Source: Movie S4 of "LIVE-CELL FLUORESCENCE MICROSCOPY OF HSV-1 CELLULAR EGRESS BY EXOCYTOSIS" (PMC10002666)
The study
The authors built fluorescent HSV-1 strains and filmed infected cells in culture to study how newly made virus particles leave a cell, where on the cell surface they do so, and what this means for neighbouring cells.

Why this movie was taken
It is one of the long confocal time-lapses used to follow virus particles at cell edges and cell-cell contacts. Vero cells (African green monkey kidney) were infected at high multiplicity with HSV-1 IH02, which carries a red capsid tag (mRFP-VP26) and the pH-sensitive envelope reporter gM-pHluorin. Magenta is most likely mRFP-VP26; capsid protein in a nucleus indicates active viral replication. No green is evident in the frames supplied. The grey image appears to be transmitted light. Single panel, 60x objective, one image every 60 s. The figure legend gives 11 to 18 h post-infection, but about 345 distinct frames would cover only about 5.75 h, so the exact span is unsure. No clock or scale bar is visible.

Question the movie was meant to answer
How does the distribution of labelled capsid protein within and between neighbouring cells change over hours of infection?

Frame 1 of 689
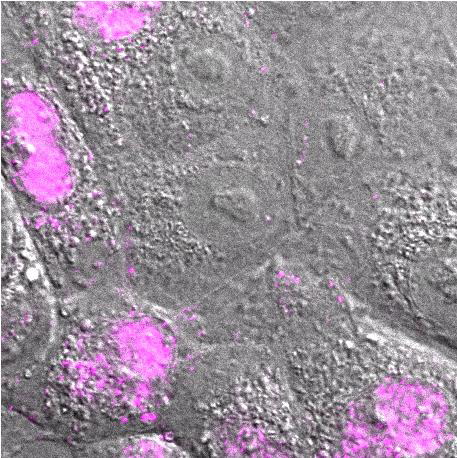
This is a sheet of Vero cells infected with HSV-1, in which mRFP-VP26 reports where capsid protein is. In HSV-1 generally, VP26 coats capsids that assemble and fill with DNA inside the nucleus. These capsids cross the nuclear envelope, acquire their final envelope from cytoplasmic membranes and leave by exocytosis. gM-pHluorin would brighten when a virion passes from an acidic vesicle to neutral medium, but no such signal is evident here, so release cannot be read directly. The movie asks how capsid protein builds up in cells and spreads toward their neighbours.

Infection is already late but uneven. Several nuclei are filled with VP26, so those cells are making viral structural proteins. Some also carry many puncta in the granular cytoplasm beside the nucleus, probably capsids or virions gathering at sites of envelopment. Between them lie cells whose nuclei show clear nucleoli and no evident VP26; despite the high multiplicity, they are either uninfected or not yet at late gene expression. Sparse puncta lie over these cells, and a short row follows what looks like a border between two of them. These may be particles released by neighbours, leftover inoculum or capsid-containing vesicles; one frame cannot tell which.

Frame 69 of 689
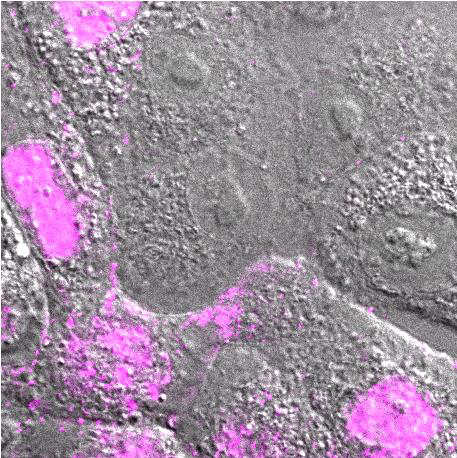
Over roughly half an hour, the infected cells gather capsid protein at particular stretches of their margin. Beside the lower-left infected nucleus, where the cells meet the large VP26-negative cell along a curved border, a few puncta become a compact cluster, then spread along the edge into a bigger patch. A second row strengthens at the edge below the elongated infected nucleus. The build-up is gradual, and largest late in the interval, which suits repeated delivery to preferred sites. In HSV-1-infected Vero cells generally, vesicles carry virions along microtubules to adherent corners and cell junctions, where deposits form as single particles arrive [PMC11406995]. These puncta are probably virions held at the surface or awaiting exocytosis; without gM-pHluorin signal, the two cannot be separated.

A smooth, dome-shaped zone beside the main patch lacks a nucleolus and caps granular cytoplasm that carries VP26, so it is probably the organelle-poor end of another infected cell; which cell owns the patch is uncertain. The large neighbours' nuclei remain negative: contact with particles has not yet yielded detectable capsid production. The earlier row between two of them has dispersed or left focus, so it was not a lasting deposit.

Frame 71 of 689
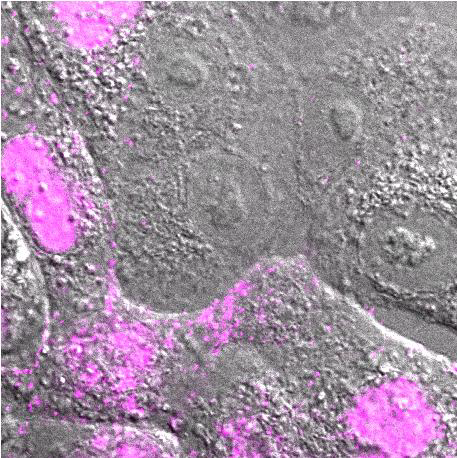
Over about a minute, the infected cells reshuffle individual VP26 puncta but keep the sites where they gather. The patch on the curved border remains, now seen as separate puncta, which suits a cluster of particles or particle-filled vesicles better than a continuous sheet of capsid protein. The row below the elongated infected nucleus also stays at its corner of the margin. Scattered cytoplasmic puncta match poorly between the two images, as expected if many are mobile, probably on microtubule-borne vesicles, though a slight focus change could also swap which ones are visible. Neither patch clearly grows, so this interval shows retention rather than new delivery.

The lower-left infected nucleus, a smooth VP26-filled oval at the start, now looks ragged because VP26-bearing granules lie against or over it and rearrange within this minute. These are probably capsids at the assembly region beside the nucleus. The large neighbours' nuclei still show no VP26.

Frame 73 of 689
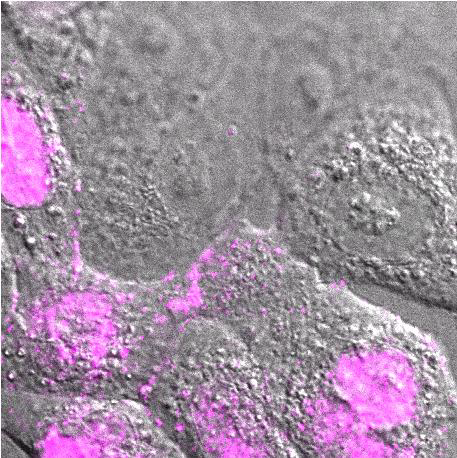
The infected cells keep their capsid protein at the same margins over about a minute. The whole field shifts together and the focal plane changes, so this is no migration, and brightness cannot be compared safely. Relative to the cells, the VP26 patch on the curved border and the row below the elongated nucleus stay in place. The patch now looks more compact, as a bent band; particles may have drawn together, but the new plane could also be cutting through a denser part. Persistence across two planes suggests the deposit has some depth, perhaps along an upright cell contact.

The lower-left infected nucleus shows a rounded upper rim around a mottled interior, with VP26-bearing granules still pressed around it, as expected for a nucleus seen through its assembly region. Most sparse puncta over the large neighbours are lost in the blur, so they probably sat at another height. The right-hand neighbour's sharply focused nucleus remains VP26-negative.

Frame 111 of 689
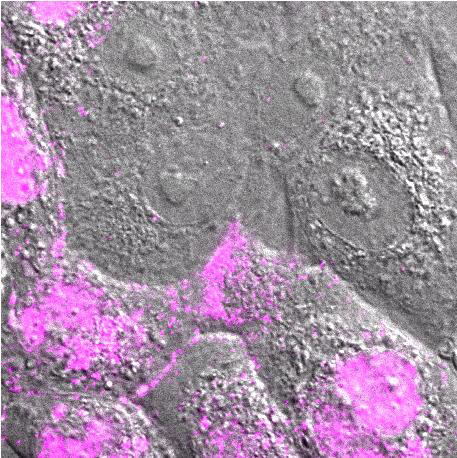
The infected cells keep adding capsid protein to the same margin sites, over roughly 19 minutes if each image is shown twice. The VP26 patch on the curved border stretches up to the pointed corner where it meets the large neighbours, then fills into a dense wedge. The VP26-bearing area in this region grows steadily to more than twice its starting size, including after focus has settled, so delivery probably outpaces loss throughout, though particles lying flatter under a changing cell edge could add to it. The wedge overlies granular cytoplasm that seems continuous with the cell of the lower-right infected nucleus, its likeliest source.

A second deposit grows from a few puncta into a straight streak between the lower-left infected cell and the dome-ended cell beside it, suggesting virions collecting along a cell contact. The dome's edge sharpens into a clear outline, as the organelle-poor end of a cell with VP26 in its granular cytoplasm. The large neighbours' nuclei, now sharply focused, remain VP26-negative, so nearby particles have not yet led to detectable capsid production there.

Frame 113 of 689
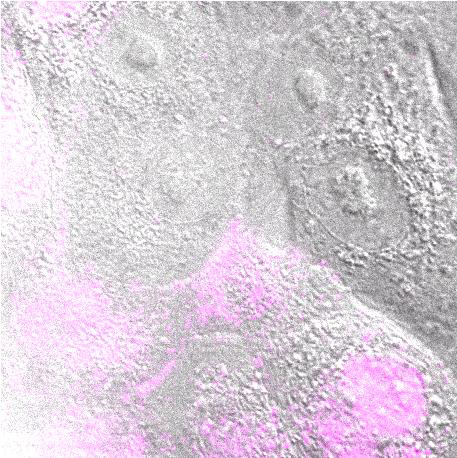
The infected cells hold their capsid protein at the same contacts over about a minute, with no clear sign of new delivery or release. The flooded transmitted light washes out VP26 most over the left-hand cells, so their paler look is not capsid loss.

The wedge keeps its triangular outline and still reaches the pointed corner. It looks less dense, especially along its outer edge, but the lower-right infected nucleus dims to a similar degree, so this too is the glare rather than particles leaving. VP26 continues around the granular cytoplasm behind the wedge, with a thin line along the curved border. The cell borders and the dome's edge lie where they were, so the cells have not visibly moved.

The streak beside the dome-ended cell also persists, supporting a stable deposit along that contact. The right-hand neighbour's nucleus remains VP26-negative; those under the glare cannot be judged as safely.

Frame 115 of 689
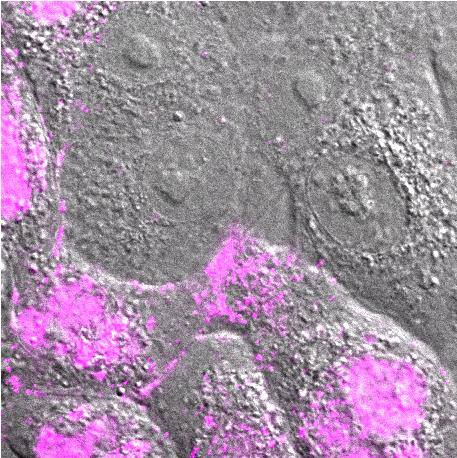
The infected cells still hold capsid protein at the same contacts about a minute later. With the glare gone, the apparent VP26 recovery in the left-hand cells is optical, not new synthesis. The wedge again has a dense band along its side facing the large neighbour, with separate puncta in the granular cytoplasm behind, so its thinner edge in the last image was a glare effect, not particle loss.

The streak beside the dome-ended cell is now narrow and broken into segments, and a similar thin line marks the border below the elongated infected nucleus. Such narrow deposits suit virions held in the cleft between cells, though vesicles lined up just inside the membrane could look the same.

The lower-left infected cell shows an evenly filled nuclear area beside lobes of VP26 puncta among granules. This suits a nucleus packed with capsid protein next to a cytoplasmic assembly region. The large neighbours' nuclei, readable again, remain VP26-negative.

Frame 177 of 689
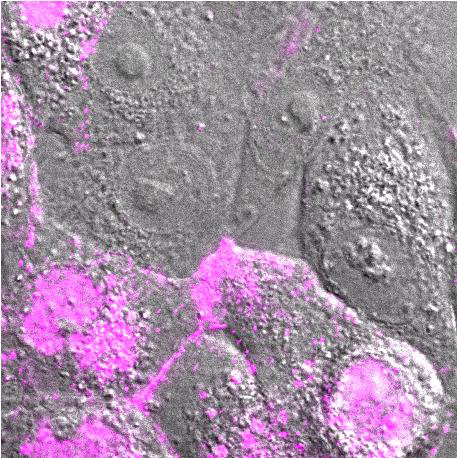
Over roughly half an hour, the infected cells extend their capsid deposits along shared borders. VP26 between the lower-left infected cell and the dome-ended cell lengthens within the first ten minutes or so, then joins the wedge as a nearly continuous line. Puncta also come to line the dome's other side, and a late row forms where the upper-left infected cell meets a large neighbour. Virions probably keep arriving at these contacts and stay trapped or tethered there, though vesicles docked inside either membrane remain possible.

The lower-left infected cell now resolves into a rounded, VP26-filled nucleus beside a dense cluster of puncta, probably its assembly region. At the start the cluster lay on the nucleus's other side, so the two have probably moved around each other.

A VP26 patch over the upper neighbours appears, compacts, then becomes blurred streaks, suggesting a passing protrusion or shed material rather than local synthesis. The right-hand neighbour's nucleus shifts past its granular cytoplasm, showing that this cell is still remodelling, yet its nucleus and those of the other large neighbours remain VP26-negative.

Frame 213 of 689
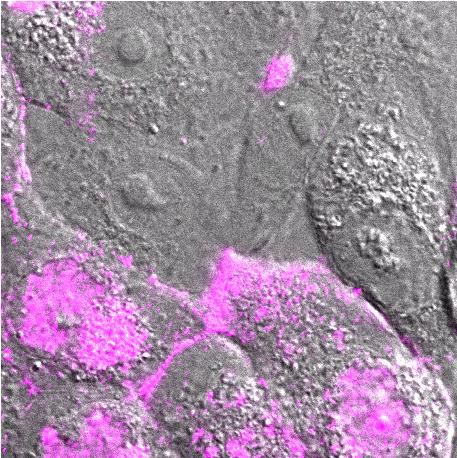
Over about 18 minutes, if each image is shown twice, the infected cells keep their main capsid deposits while their margins shift. The wedge persists, but VP26 spreads from its pointed corner along the edge facing the large neighbour, and more puncta lie among the granules behind. Continued virion delivery probably contributes, although the corner also draws back slightly and blurs partway through, so flattening or refocusing could broaden it too. Late on, a few puncta appear farther along the contact with the right-hand neighbour.

The streak beside the dome-ended cell thickens and still joins the wedge, whereas the puncta on the dome's other side become sparse, so not every contact retains particles equally. The cell at the far left pulls its visible margin back, with VP26 still lining it, which suggests the deposit travels with the membrane.

The patch over the upper neighbours recompacts early and then stays put, so my "passing" description was premature; it may be a trapped cell fragment or a local deposit. The large neighbours' nuclei remain VP26-negative.

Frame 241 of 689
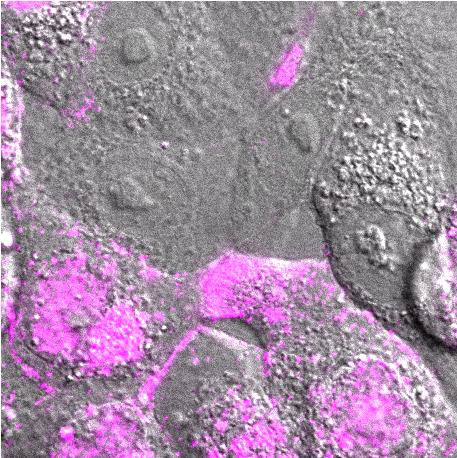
The infected cells are changing shape over about 14 minutes, if each image is shown twice, while their capsid deposits largely stay with them. A smooth crescent opens between the dome-ended cell and the cell bearing the wedge, mostly in the second half, and the dome's tip becomes angular. These cells are probably pulling apart as contraction and weakened adhesion act late in infection, though a thin sheet of membrane may still span the crescent. The wedge compacts into a dense patch, and VP26 remains along both sides of the crescent. The streak persists beside the dome but no longer clearly joins the wedge, suggesting particles tethered to, or docked inside, separate cell edges.

Puncta gradually fill more of the contact with the right-hand neighbour, consistent with continued delivery. A rounded cell with VP26 at its margin also bulges against that neighbour, whose nucleus remains VP26-negative. The patch over the upper neighbours stretches into a tailed spindle, favouring a deformable cell fragment or protrusion over a fixed deposit.

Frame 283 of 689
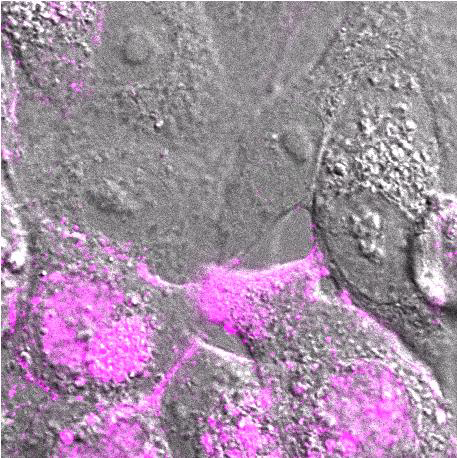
The infected cell bearing the wedge is pulling back while still anchored at its contacts, over about 21 minutes if each image is shown twice. Its pointed corner flattens and the edge facing the large neighbours becomes concave, while the end against the right-hand neighbour draws into a VP26-rich point. Late on, a small gap opens just below that point, as though adhesion fails beside a surviving attachment. Contraction is the likely cause. VP26 stays on the stretched edge, and puncta appear farther up the neighbour's border; these could be virions tethered to its surface or carried on the attached membrane. The crescent beside the dome persists, with VP26 along its sides.

The spindle over the upper neighbours lengthens, then within a few minutes leaves only a faint streak. It probably retracted, detached or left focus, so my earlier "trapped" or fixed-deposit reading looks wrong. The large neighbours' nuclei, including the right-hand one, remain VP26-negative.

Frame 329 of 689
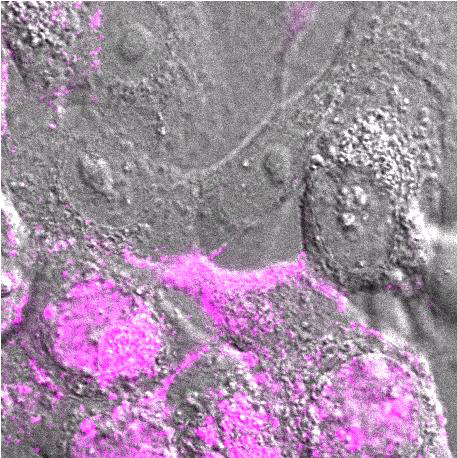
The infected cell bearing the wedge and its right-hand neighbour are coming apart along their lower contact, over about 23 minutes if each image is shown twice. The small gap from the last interval closes within minutes, so adhesion had not failed permanently there. A larger gap then opens farther down, mostly in the second half, as the neighbour's lower end draws up and rounds. Pulling by both cells on weakening adhesions is probable. VP26 still marks the surviving attachment and the newly freed infected-cell edge, suggesting that many particles stay bound to, or docked inside, this cell rather than washing away.

The wedge spreads into a band that joins the deposit to its left, and a thin VP26-bearing spike reaches over the large neighbour, perhaps a retraction fibre. Above, a curved ridge lengthens steadily across the VP26-negative cells, probably a moving cell margin or membrane fold. The tailed spindle returns, so loss by detachment now looks unlikely. The large neighbours' nuclei remain VP26-negative.

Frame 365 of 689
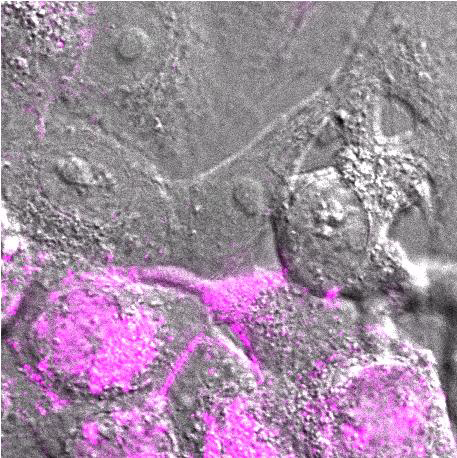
The VP26-negative right-hand neighbour is now retracting in earnest, over about 18 minutes if each image is shown twice. Its granular cytoplasm first bunches above the nucleus, then in the last third collapses into thick strands with smooth gaps between them, probably retraction arms still anchored at old adhesions. Its nucleoli remain visible, which argues against mitotic rounding. Infection before detectable VP26, bystander injury and pulling by neighbours are all possible, so a VP26-negative nucleus does not prove this cell healthy or uninfected.

As the neighbour's lower edge rounds, VP26 along that contact condenses from a row into one bright spot at a surviving attachment. Particles bound to moving membrane would be swept together this way without new delivery. The wedge's left arm likewise draws into a smooth band, while a VP26 line sharpens along the dome's right border, probably capsids lining a contact as the crescent reshapes.

The curved ridge straightens and meets a second line, favouring a cell border under tension.

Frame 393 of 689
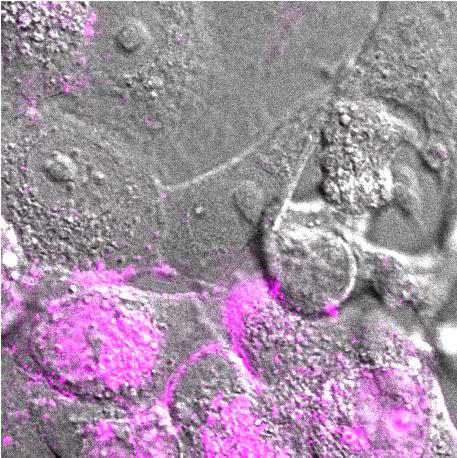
The VP26-negative right-hand neighbour moves from retraction to near-collapse over about 14 minutes, if each image is shown twice. Its granular cytoplasm draws off the strands into a compact ball, set apart from a nucleus that becomes smaller and rounder. Taut fibres still anchor it, so contraction against surviving adhesions is likely. Its nucleoli lose relief midway, through focus or nuclear change; early infection or injury remains possible.

The wedge-bearing infected cell also pulls in. Its broad corner rounds up and VP26 gathers along its side, while the left arm thins and splits around a smooth lens-shaped gap. VP26 on both sides of that gap suggests particles stay with each separating surface, possibly including the large neighbour's. A second bright spot condenses against the shrinking neighbour while the first persists, again suiting sweeping on moving membrane rather than new delivery.

The dome rounds out, its VP26 line becomes an arch over its tip and the crescent narrows, so these cells were not permanently parting, as I implied earlier.

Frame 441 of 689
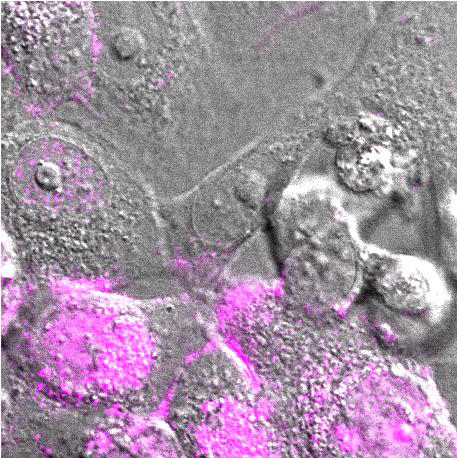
The large neighbour at the left, VP26-negative until now, has begun making capsid protein. Over about 24 minutes, if each image is shown twice, the first faint VP26 puncta appear in its nucleus about eight to ten minutes in. They then multiply until they cover about half of it, confined within the nuclear outline and sparing the nucleolus. This argues against particles lying on top. VP26 is a late protein, and nuclear puncta probably mark early capsid assembly. Its nucleolus finishes rounding into one compact body; infection may cause this, but the VP26-negative upper-left neighbour's nucleolus is just as round. The earlier negative nucleus did not mean escape. Even at high multiplicity, reporter onset in Vero cells can differ by over 3 hours [PMC5671993], so a slow start from the inoculum and a later infection by progeny from neighbours are both possible.

The right-hand neighbour rounds up, with granular cytoplasm balled apart and a rounded body of unclear ownership against its lower side. As it contracts, a triangular gap opens beside the middle neighbour, and VP26 puncta fan over that cell's lower edge, probably carried on stretched membrane. The dome's VP26 arch breaks into segments as this contact reshapes.

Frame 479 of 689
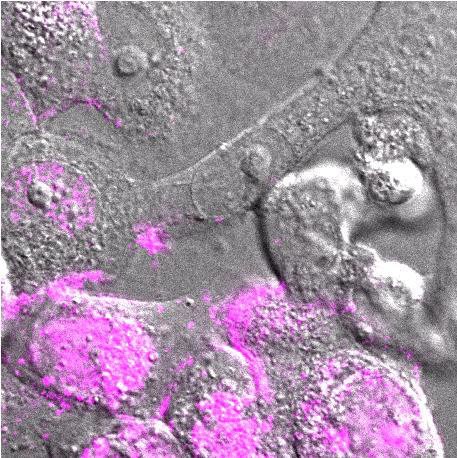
The middle neighbour and the wedge-bearing infected cell separate over about 19 minutes, if each image is shown twice, and capsid protein moves away with the neighbour's retreating side. The VP26 fan over the middle cell condenses within minutes into a compact patch, trailing thin VP26-bearing fibres back to the infected cell. The patch then pulls toward the left neighbour as the smooth gap widens and the fibres fade. Contraction probably swept surface-bound virions together, leaving them on neighbour membrane or a torn-off infected-cell remnant; capsid entry is not shown.

The left neighbour's nuclear VP26 strengthens and merges into larger patches, supporting ongoing capsid production. The middle neighbour's nucleus remains negative.

The upper-left infected cell's lower margin becomes a concave arc lined with VP26, another sign that deposits follow retracting edges. The right-hand neighbour's granular ball repeatedly bulges and reshapes, suggesting blebbing under persistent contractility, while VP26 at the cell's base briefly sharpens into a row. The rounded body against its lower side may belong to another cell.

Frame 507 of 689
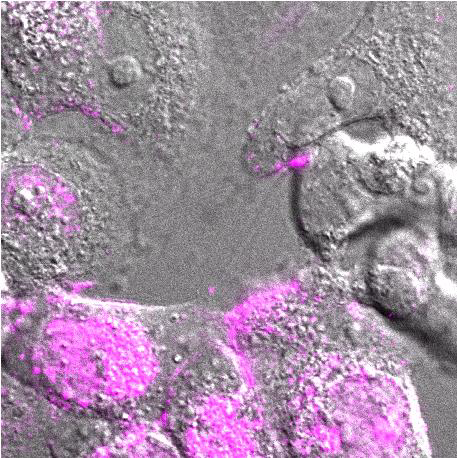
The middle neighbour's attachment to the left neighbour gives way, releasing tension stored in the sheet. For roughly 10 minutes (if each image is shown twice) the middle cell stays stretched. Then, between two consecutive images about a minute apart, its arm and nucleus recoil toward the shrinking right-hand cell, its taut upper border vanishes and its tip rounds up. The left neighbour's nucleus shifts slightly the opposite way in the same step. Such a snap suits adhesion failure under contractile load, not crawling.

The VP26 patch travels with the recoiling arm and ends as a streak and puncta at its tip, against the right-hand cell. Capsid material is therefore physically attached to the middle cell, probably as virions or an infected-cell remnant on its surface. Its nucleus remains VP26-negative, so productive infection from this transfer is not shown.

The left neighbour's nuclear VP26 stays about as dense through the recoil, so losing the contact does not visibly disturb capsid production. The right-hand cell keeps reshaping as its granular foot narrows to a stalk on the wedge-bearing cell, whose own VP26 deposit stays put.

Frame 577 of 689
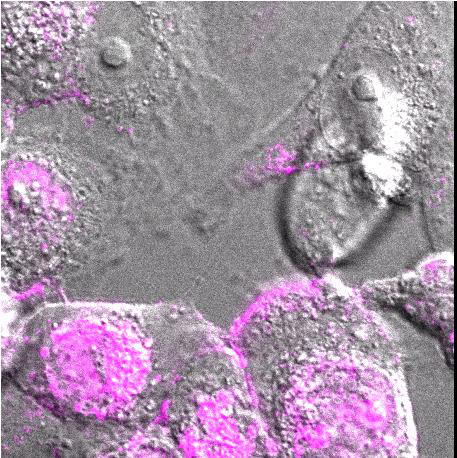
The right-hand cell pulls free of its lower neighbour and packs into a smooth bag over about 35 minutes, if each image is shown twice. Within the first six minutes or so, the rounded body against its lower side draws aside as a VP26-containing body tethered to the wedge-bearing cell by a granular arm. It is therefore probably part of another infected cell. The right-hand cell's stalk then shortens to a pointed attachment, while a raised, out-of-focus lobe spreads over the middle cell beside its granular cytoplasm, suggesting continued contraction around few remaining adhesions.

The VP26 deposit at the middle cell's tip, compact at first, spreads as beads along the seam between these two cells, and its free end frays into loose puncta. Shearing of surface-bound particles explains this better than new delivery, and the middle nucleus remains VP26-negative. The wedge meanwhile smooths into a band following its cell's rounding margin.

The left neighbour's nuclear VP26 becomes slightly denser, supporting ongoing capsid production.

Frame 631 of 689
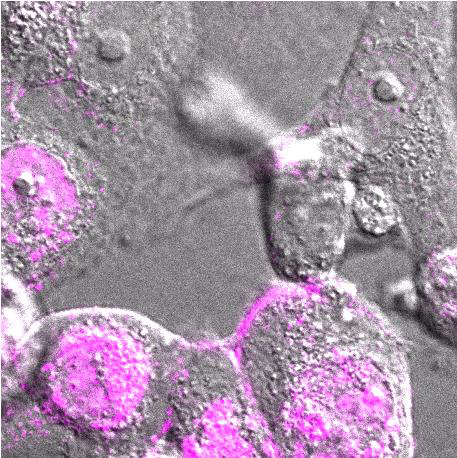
The middle neighbour's nucleus begins to show capsid protein at the end of this interval of about 27 minutes, if each image is shown twice. In the last five minutes or so, faint VP26 puncta appear inside its outline and cover roughly a tenth of it, having been absent before. The signal is weak, but its nuclear confinement suits the onset of late expression.

Meanwhile the right-hand cell breaks up its rounded form. Within about nine minutes, a raised, out-of-focus lobe swings across the middle cell and projects from its far side, uncovering that cell's nucleus. The granular ball slides aside and tightens into a nearly separate sphere. Clear bulges at the foot on the wedge-bearing cell swell and shrink within minutes. This suggests blebbing in an injured or dying cell, though its cause remains unclear. The neighbouring VP26-containing body hangs on by a thin thread until about three-quarters through, then rounds up.

VP26 at the seam blurs as the lobe lifts, while puncta appear along the middle cell's edge, again suiting mechanical redistribution.

The left neighbour's nucleus fills more evenly, and VP26 puncta increase in the cytoplasm below it, probably marking capsids that have exited the nucleus. The lower-left cell's margin domes, suggesting rounding.

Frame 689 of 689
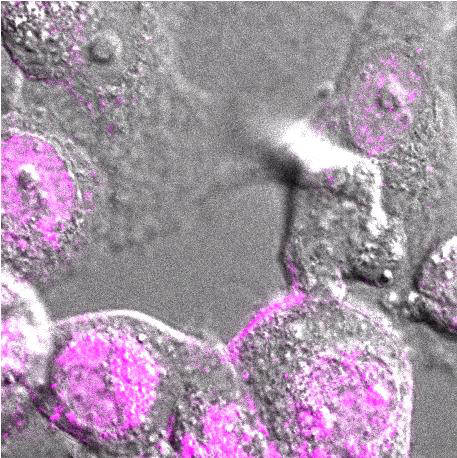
The middle neighbour is now plainly making capsid protein. Over about 29 minutes, if each image is shown twice, VP26 puncta multiply within its nuclear outline and brighten steadily to fill most of it, while its nucleolus stays largely clear. The swept particles fanned over this cell only about 1.5 hours before its first nuclear signal, short for a new infection to reach late expression. A slow infection from the inoculum, or exposure to earlier progeny, is therefore likelier than that transfer. The upper-left large neighbour's nucleus remains VP26-negative.

The collapsing right-hand cell draws its raised lobe back. Its granular sphere enlarges, reconnects through a thick strand and spreads against the cell body, so blebbing and recoil fit better than fragmentation. VP26 extends from its foot up its side, probably as particles on deforming membrane.

The lower infected cells round further, filling the notch between them, while the wedge-bearing cell keeps its VP26 band. Capsid material thus stays largely at cell surfaces and contacts as the sheet contracts.

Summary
HSV-1 makes capsid protein in the nucleus, and envelopes and exports particles through the cytoplasm. Here mRFP-VP26 shows that output gathering at preferred margins. Times assume each image is shown twice. At the start, several nuclei are already full of VP26 while large neighbours are negative. Over the first 1.5 to 2 h, infected cells steadily build a dense wedge at a pointed corner and lines along shared borders, probably virions retained outside or vesicles docked inside.

From about 2 h, the sheet contracts. Contacts open, and deposits move with the retracting edges. From about 2.7 h, the VP26-negative right-hand neighbour retracts, then rounds and blebs. At about 3.4 h, the left neighbour's nucleus begins accumulating VP26. Between about 3.5 and 4.2 h, capsid material is swept over the middle neighbour, whose attachment to the left neighbour then snaps within about a minute. That cell's nucleus turns positive at about 5.2 h. The upper-left large neighbour's nucleus stays negative to the end, at about 5.75 h.

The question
The movie answers this partly. Within infected cells, VP26 remains high in nuclei while peripheral deposits grow from scattered puncta (frame 1) to a wedge and border lines (frames 111 to 213). These later condense or spread as cells contract (frames 283 to 393). In other Vero work, HSV-1 particles and Rab6 secretory vesicles likewise gather at adherent corners and junctions, and the Rab6 sites exist without infection [PMC11406995]. Between cells, VP26 lines contacts, and a cluster moves with the middle neighbour (frames 441 to 507), showing physical transfer or attachment. Two initially negative nuclei turn positive (left, by frame 413; middle, by frame 631).

The movie does not show that transferred particles caused those infections. The cluster reached the middle cell only about 1.5 h before its nuclear signal, which is short. A slow start from the inoculum, or infection by progeny released before or early in filming, fits better; the frames cannot choose between these. With no evident pHluorin signal, release, surface retention and docking cannot be separated, and focus changes limit brightness comparisons.

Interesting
First, deposits follow retracting membrane and are swept into spots, so contraction may redistribute virions without new release. I am fairly confident of the movement, less of the particles' location. Surface antibody on unpermeabilised cells, a membrane label and myosin inhibition would test it.

Second, nuclear VP26 begins hours apart despite high multiplicity. Reporter onset in Vero cells at high multiplicity can differ by more than 3 h [PMC5671993], so cells may differ in dose or pace, or the late ones may be second-round infections. The delay is clear; its cause is not. The left nucleolus becomes compact and round around onset, but the upper-left neighbour's is equally round without VP26, so nucleolar shape does not mark late expression here. Single-cell immediate-early and VP26 reporters, and neutralising antibody after adsorption to limit later spread, would help separate these.

Third, the right-hand neighbour collapses without evident nuclear VP26. It may be infected but blocked before late expression, or injured by its neighbours. I am sure of the collapse, unsure of the cause. Staining for ICP4, with a caspase reporter and membrane-integrity dye, would separate these, alongside uninfected cells imaged identically to check for light damage.

